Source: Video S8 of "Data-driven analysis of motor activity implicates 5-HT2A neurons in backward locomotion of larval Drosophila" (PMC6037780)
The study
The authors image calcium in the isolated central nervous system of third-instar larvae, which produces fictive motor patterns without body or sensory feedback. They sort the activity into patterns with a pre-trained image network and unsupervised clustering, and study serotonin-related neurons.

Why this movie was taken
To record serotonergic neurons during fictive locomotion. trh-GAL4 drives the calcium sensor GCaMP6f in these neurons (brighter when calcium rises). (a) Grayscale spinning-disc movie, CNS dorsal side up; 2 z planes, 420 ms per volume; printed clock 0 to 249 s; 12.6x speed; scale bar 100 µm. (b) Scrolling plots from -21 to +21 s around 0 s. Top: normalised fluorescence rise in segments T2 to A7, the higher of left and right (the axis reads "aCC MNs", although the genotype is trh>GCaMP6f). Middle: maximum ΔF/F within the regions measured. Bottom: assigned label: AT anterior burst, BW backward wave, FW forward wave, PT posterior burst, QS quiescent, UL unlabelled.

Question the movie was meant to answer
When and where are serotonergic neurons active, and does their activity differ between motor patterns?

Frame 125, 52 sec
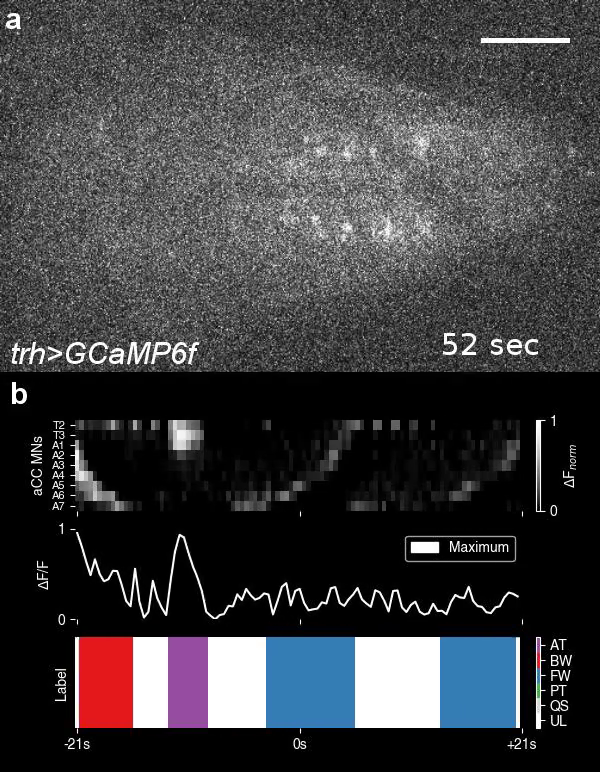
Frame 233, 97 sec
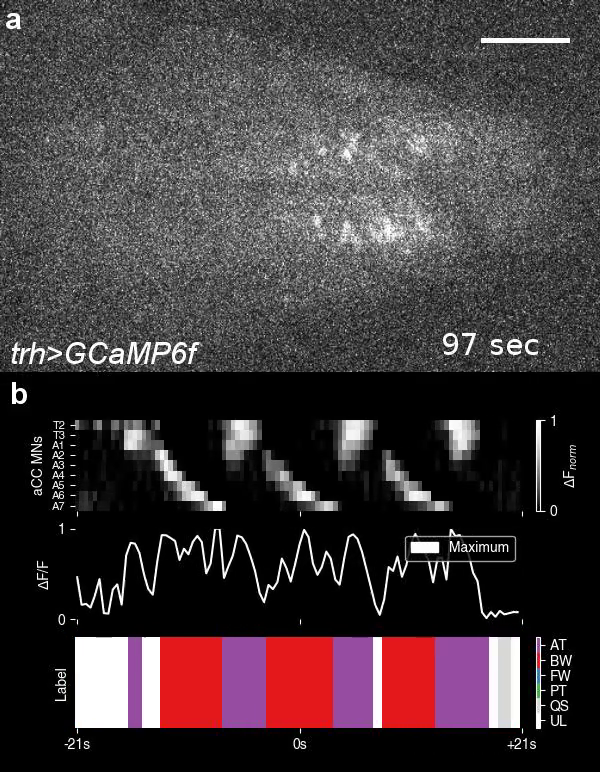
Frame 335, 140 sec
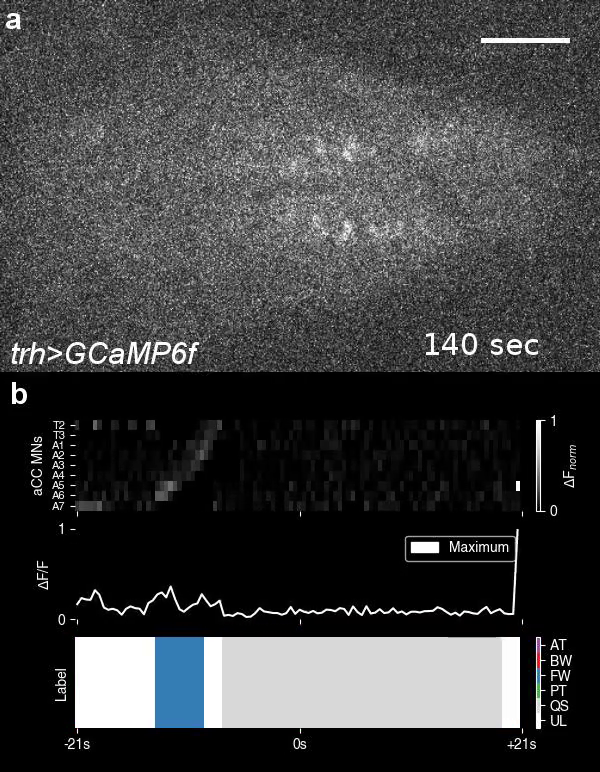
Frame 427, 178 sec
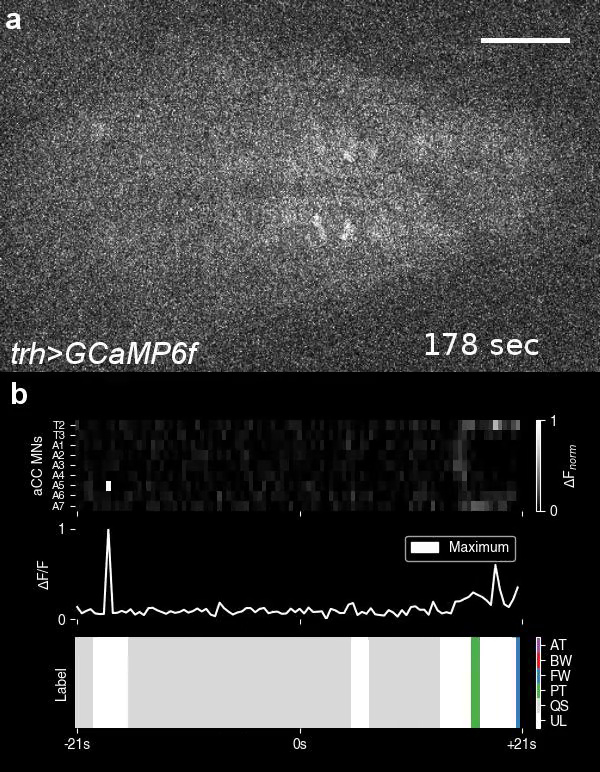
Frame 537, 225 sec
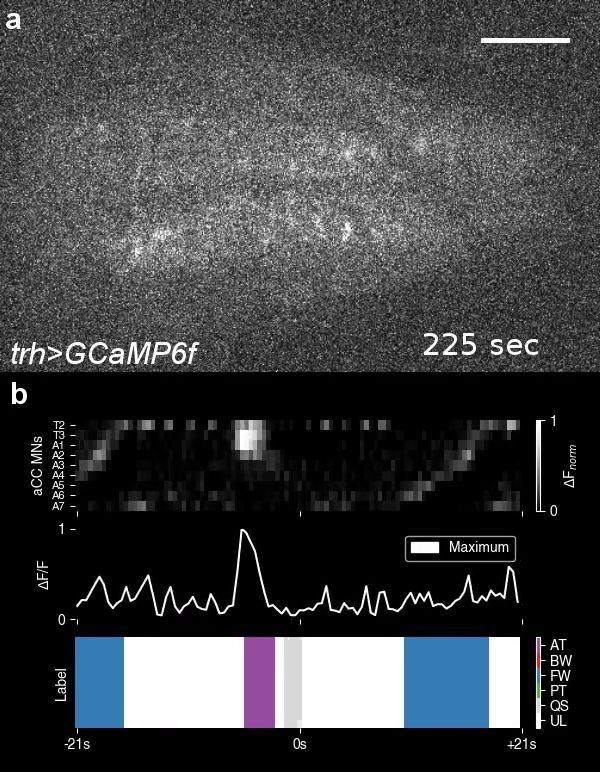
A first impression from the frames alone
A near-synchronous mid-cord rise ends each long silence and is followed at once by pulsing in T2. Frames: the plots show A1 to A4 rising almost together at about 31 s, and a weak T3 to A5 column lasting about 1 s at about 193 s. Within about 1 to 2 s, T2 pulses begin in both cases. The first rise runs on as a backward wave; the second dies out and leaves activity at both ends. Later patterns do not start this way: forward waves follow end activity, and bout waves follow anterior bursts. The classifier has no class for it, so the second event is left unlabelled and then called a brief posterior burst. Inference: a shared, cord-wide input to the trh neurons may switch the network from quiet to an idling state, with the outcome depending on its strength. Only two examples in one preparation; scattered light could exaggerate synchrony.

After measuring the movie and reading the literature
Mid-cord flash sometimes ends silence in larval cord
In isolated fly-larva nerve cords, serotonin-line neurons in the middle segments lit up almost together at the end of both long silences in this movie and, by eye, about 11 of 26 silences plotted for four larvae, so it is a common but not a general way to restart.

What is untested comes first: no cause was tested, synchrony is limited by 420 ms sampling, and recurrence was counted by eye from a figure, unblinded, with no chance rate.

The larval nerve cord alternates between fictive crawling and silence. Both silences that end in this movie end with a mid-cord rise in serotonin-line neurons (2 of 2). At 31 s, T3-A3 reach half-rise within 0.3 frame, A4 lags slightly, and a backward wave follows. Its A2-A6 front takes 3.5 frames, against 5.6-6.9 in three later waves that follow anterior bursts. At about 193 s a weaker rise (2-5% dF/F), centred on A2-A4, stands three times above any fluctuation in the silence when pooled, although several single regions do not reach threshold. It fades, leaving T2 and A7 active before a forward wave. Shift, background and spatial profile argue against artefact. T2 then pulses every 1.7-2.1 s, but its first rise cannot be placed clearly after the column.

Fig. S7c plots four such larvae. About 11 of 26 silence ends show a clear column: 5 of 6 in larva 1 (this movie's), 0 of 7 in larva 2, 5 of 7 in larva 3, 1 of 6 in larva 4; three more are faint. Ten of the eleven thus come from two larvae. Many of the rest start at T2 or A7, and one column follows a backward wave and precedes a silence. The pattern is a feature of some preparations, not a rule.

In other movies, the one long pan-neuronal silence ends similarly, so the event need not be particular to trh neurons; that rests on one example. Motor-neuron movies give 0 of 4 clear cases. Backward waves also begin near T3-A3 outside long silences, so ordinary backward-wave initiation remains a serious rival. I give about 50% to a mid-cord restart of the network, reflected by trh neurons, and 30% to that rival. The first reader's switch, with outcome set by strength, is unproven: a dim column can travel backward and a clear one can precede a forward wave.

The paper plots these data in Fig. S7c but describes only stronger activity in backward patterns. The nearest work I opened, Pulver 2015, reports synchronous anterior activity starting backward waves, sometimes without a wave, and abdominal initiation after ablation. What is left as new is small: a T3-A4 onset without ablation, ending some silences. It is a new case of a known kind.

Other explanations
1. Ordinary backward-wave initiation in T3-A3, with no special link to silence: about 30%. For: RRa waves near frames 450 and 507 start in A1-A3; pan-neuronal bout waves also start near A1-A3; larva 1 has a second T3/A1-led wave about 10 s after a burst. Against: in this movie the three bout waves follow anterior bursts and have a slower A2-A6 front; event 2 never becomes a wave.
2. Shared input that switches the network to idling, with outcome set by strength (first reader): about 12%. For: T2 rhythm and column start within about a second of each other. Against: about 15 of 26 silences end without a clear column; T2 pulsing starts without one in larva 1 and recurs between waves; a dim column in larva 3 still travels as a backward wave, while a clear column in larva 4 is followed by a forward wave, so strength does not obviously set outcome. Strength was not measured there.
3. Scatter, movement or illumination: about 5%. Against: local profile, cell-like structure, no shift, stable background. Scatter may still exaggerate synchrony, above all in the pan-neuronal movie, where distant regions rise together.

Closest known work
PMC4637366 (Pulver 2015; passages opened), nearest: in isolated CNS motor neurons, waves start with bilaterally synchronous activity in distal segments; no wave follows 12% of anterior cases; backward waves normally start in thoracic segments, and abdominal segments can start them after ablation. Left as new: a T3-A4 onset without ablation, seen in trh neurons, at the end of some silences (about 11 of 26).
PMC9018013 (2022; passages opened): suggests latent oscillators in medial segments; mid-cord restart after silence not found in the passages.
PMC10409504 (Liu 2023; passages opened): synchronous A31c/A26f activity between forward waves; different neurons and phase.
PMC4918770 (Lemon 2015; passages opened): whole-CNS waves; restart after silence not found in the passages.
PMC12088524, PMC12463391, PMC6097840: search openings only.

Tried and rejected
Movement, illumination, duplicates and specks as causes. 'Every long silence ends this way': rejected (about 11 of 26 clear; 0 of 4 in motor-neuron movies). My first count of 11-12 of about 22 was corrected to 11 of 26 on rechecking the same crops; 'preferentially' and 'about half' were dropped. Half-rise times for T2-A1 in bout waves were unusable because anterior bursts overlap, so only A2-A6 were compared. Independence from trh cells rests on one pan-neuronal event. Not run: blinded digital scoring of Fig. S7c, a chance rate for columns, strength against outcome, faster imaging, cutting descending connections.

